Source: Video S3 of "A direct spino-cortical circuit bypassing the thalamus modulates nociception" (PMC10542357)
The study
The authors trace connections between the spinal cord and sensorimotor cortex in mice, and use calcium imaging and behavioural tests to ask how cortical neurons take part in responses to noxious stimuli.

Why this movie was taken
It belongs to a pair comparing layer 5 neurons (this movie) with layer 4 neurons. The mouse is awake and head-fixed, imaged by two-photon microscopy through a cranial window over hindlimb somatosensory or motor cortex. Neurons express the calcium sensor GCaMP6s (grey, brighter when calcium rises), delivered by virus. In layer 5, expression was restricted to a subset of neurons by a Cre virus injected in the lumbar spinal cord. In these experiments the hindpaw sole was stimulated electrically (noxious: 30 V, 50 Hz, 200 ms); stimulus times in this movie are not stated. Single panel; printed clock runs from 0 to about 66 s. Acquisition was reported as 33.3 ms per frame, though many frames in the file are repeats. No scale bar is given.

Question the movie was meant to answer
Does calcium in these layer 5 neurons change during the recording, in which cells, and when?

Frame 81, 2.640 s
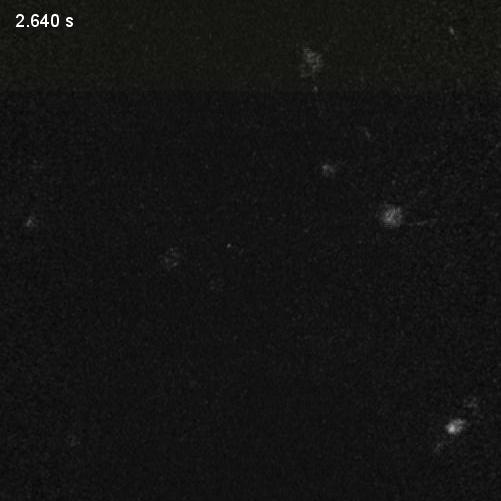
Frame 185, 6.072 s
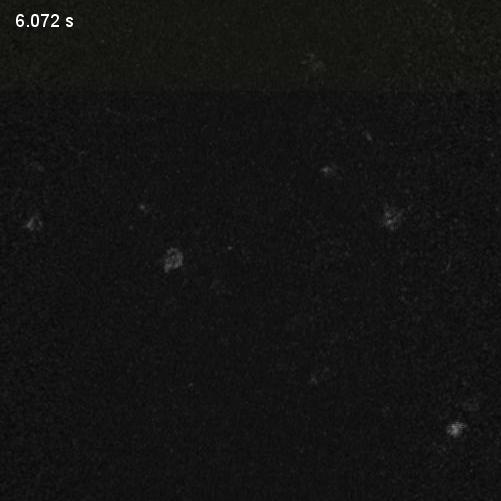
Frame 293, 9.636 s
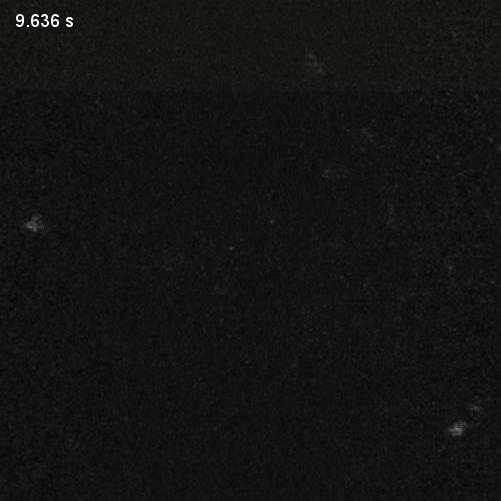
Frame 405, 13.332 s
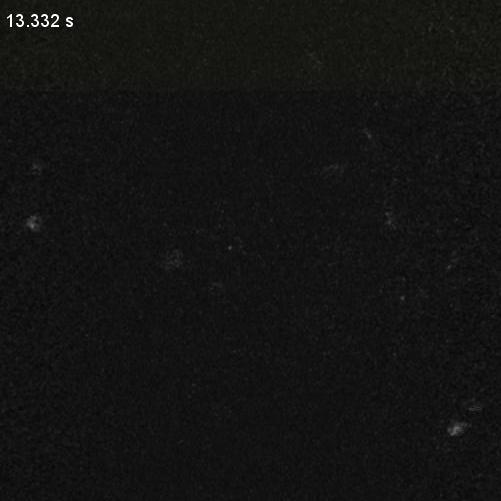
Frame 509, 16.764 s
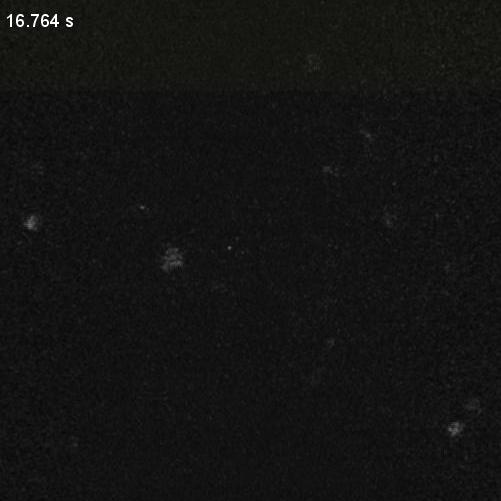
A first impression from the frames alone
Far-left and right-hand neurons are active in alternating epochs. Seen: the right-hand neuron is bright at about 1–5 s and 35–50 s, when the far-left neuron is mostly dim. The far-left neuron is bright at about 8–33 s and 52–65 s, when the right-hand soma is faint. Within the second right-hand epoch, the right-hand cell dims at about 40–42 s as the far-left cell doubles. It rises again by 44–45 s and the far-left cell then falls. The notes describe these cells separately and do not point out the exchange. Inference: the two output cells may belong to opposed ensembles, through mutual inhibition or opposite tuning to arousal or movement. These states last many stimulus cycles. There are only a few alternations, and slow signals can anticorrelate by chance.

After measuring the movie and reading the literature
Two cortical output neurons take turns being active
In one minute of imaging from one mouse receiving what are probably foot shocks about every five seconds, one cortical output neuron was bright mainly while the image jittered and another mainly while it was steady, so the two took turns; that the jitter reflects the animal moving is likely but was not tested.

What could not be tested comes first. There is no behaviour video or calcium-independent label, so movement is inferred from image jitter, and everything here is two cells, one animal and one minute.

The exchange itself is real. After registration, the far-left and right-hand neurons are anticorrelated (Spearman -0.74). Both are bright in only 9 of 500 frames, against 138 for the right cell alone and 275 for the left alone, and the smaller exchange near 40-44 s is present. It is the most negative pair among 13 modulated regions found automatically. Surrogates reject chance, but with about nine effective samples and a pair chosen by eye their p-values are optimistic, and slow negative pairs are common in the layer 4 movie.

The shift needed to register each frame is a crude motion record. It follows the right cell (+0.69) and opposes the left (-0.63), and still does so when the bright cells are masked from registration (+0.79, -0.74). In six jitter bouts the right cell rises six times and the left falls five times. A common state with opposite coupling is therefore my preferred account (about 65%). Several measurements weaken it. Within separate windows the left cell's link to motion is not significant. Its large fall after 32.6 s started before jitter rose. In quiet periods shocks predict its falls better than motion does. An L-R link of -0.55 survives the original motion correction; it shrinks to -0.26 only with the best of 25 motion traces. Only 2 of 13 regions are strongly motion-coupled, so opposed ensembles are not shown.

Focus change is unlikely: the left soma keeps its shape, landmarks follow neither cell and a third neuron's shock-locked peaks stay similar. Axial motion is not formally excluded. Mutual inhibition is untested; the staggered hand-over, with gaps of about 1-2 s, does not favour it.

The most novel reading left is that the left cell loses calcium after shocks (9 of 11). It is suggestive: shock timing ranks only third lowest of 41 phases, and jitter also rises around quiet-period shocks.

The paper does not report or plot this. Its text, Fig. 5 and Fig. S6 give evoked increases and latencies, and its Methods say no brain motion was detected, unlike here. The kind is known: movement enhances 53% and suppresses 38% of motor-cortex layer 5B neurons (PMC4451462). What remains new is one example pair in spinal-labelled hindlimb-area cells during shocks.

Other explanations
1. Focus or tilt artefact, about 5%. FOR: jitter accompanies R's epochs. AGAINST: L keeps its shape while its 5th-95th percentiles span 11.5-60; a landmark composite is unrelated to L (0.03) or R (-0.10), and L-R stays -0.74 after regressing it out; the middle cell's peaks stay 17.7-29.0. Caveats: some landmarks carry activity (one is shock-locked), and axial motion cannot be measured.
2. Chance alignment of slow signals, about 20%. FOR: about 9 effective samples, two long R bouts, a picked pair; common negative pairs in S2; non-significant within-window coupling of L to motion. AGAINST: surrogates; L-R is negative within 8-34, 35-51 and 52-66 s (-0.47, -0.38, -0.33), though R is near its floor in the two quiet windows; bout counts.
3. Mutual inhibition between cells or ensembles, about 10%. FOR: residual anticorrelation. AGAINST: L falls about 1.2 s before R rises and recovers about 1.9 s after R falls; no clean second group (BR with R only +0.31). Not testable by correlation.
4. Shocks drive the alternation. Not for R: stimulus-locked mean change 0.0 over 11 shocks. For L shocks may contribute (9 of 11 falls), but cannot by themselves make epochs lasting many cycles.

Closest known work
Nearest: PMC4451462 (opened): patch clamp of motor-cortex layer 5B in awake mice; movement enhances 53% of neurons (24 of 45), suppresses 38% and leaves 9% unchanged, stable over bouts and independent of projection class. Same: opposite-signed state coupling in neighbouring layer 5 output neurons. Differs: M1 (forelimb), measured movement, spikes, no shocks. Left as new: only one example pair in spinal-labelled cells of the hindlimb area during shocks, with movement inferred.
PMC6565743 (opened): barrel cortex; of run-speed-modulated L5 cells, 10% rise and 36% fall monotonically with speed (other area, other task).
PMC12095750 (opened): M1 corticothalamic cells suppressed, corticospinal cells positively correlated with movement; R fits this, L does not.
PMC9732016 (opened): corticospinal S1/M1 calcium in lever pressing; no opposed pair in passages read.
PMC10175564 (opened): no match for suppression terms.
PMC5766587 (abstract only): slow anticorrelated ensembles in isolated S1, split by layer; our two cells share one plane.

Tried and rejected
Registration driven by bright cells: masked and split-field registrations agree with the global one (0.94-0.97). Bright spots on R as the source: soma alone gives the same value. Landmark brightness as cause: rejected, though the landmark at (206, 142) is itself shock-locked and not static. Two opposed groups: not supported in 13 regions. Movement as trigger of each fall of L: not supported, see 32.6-34.85 s. Layer 4 as a negative control: too still to test. Bleaching: both cells recover.

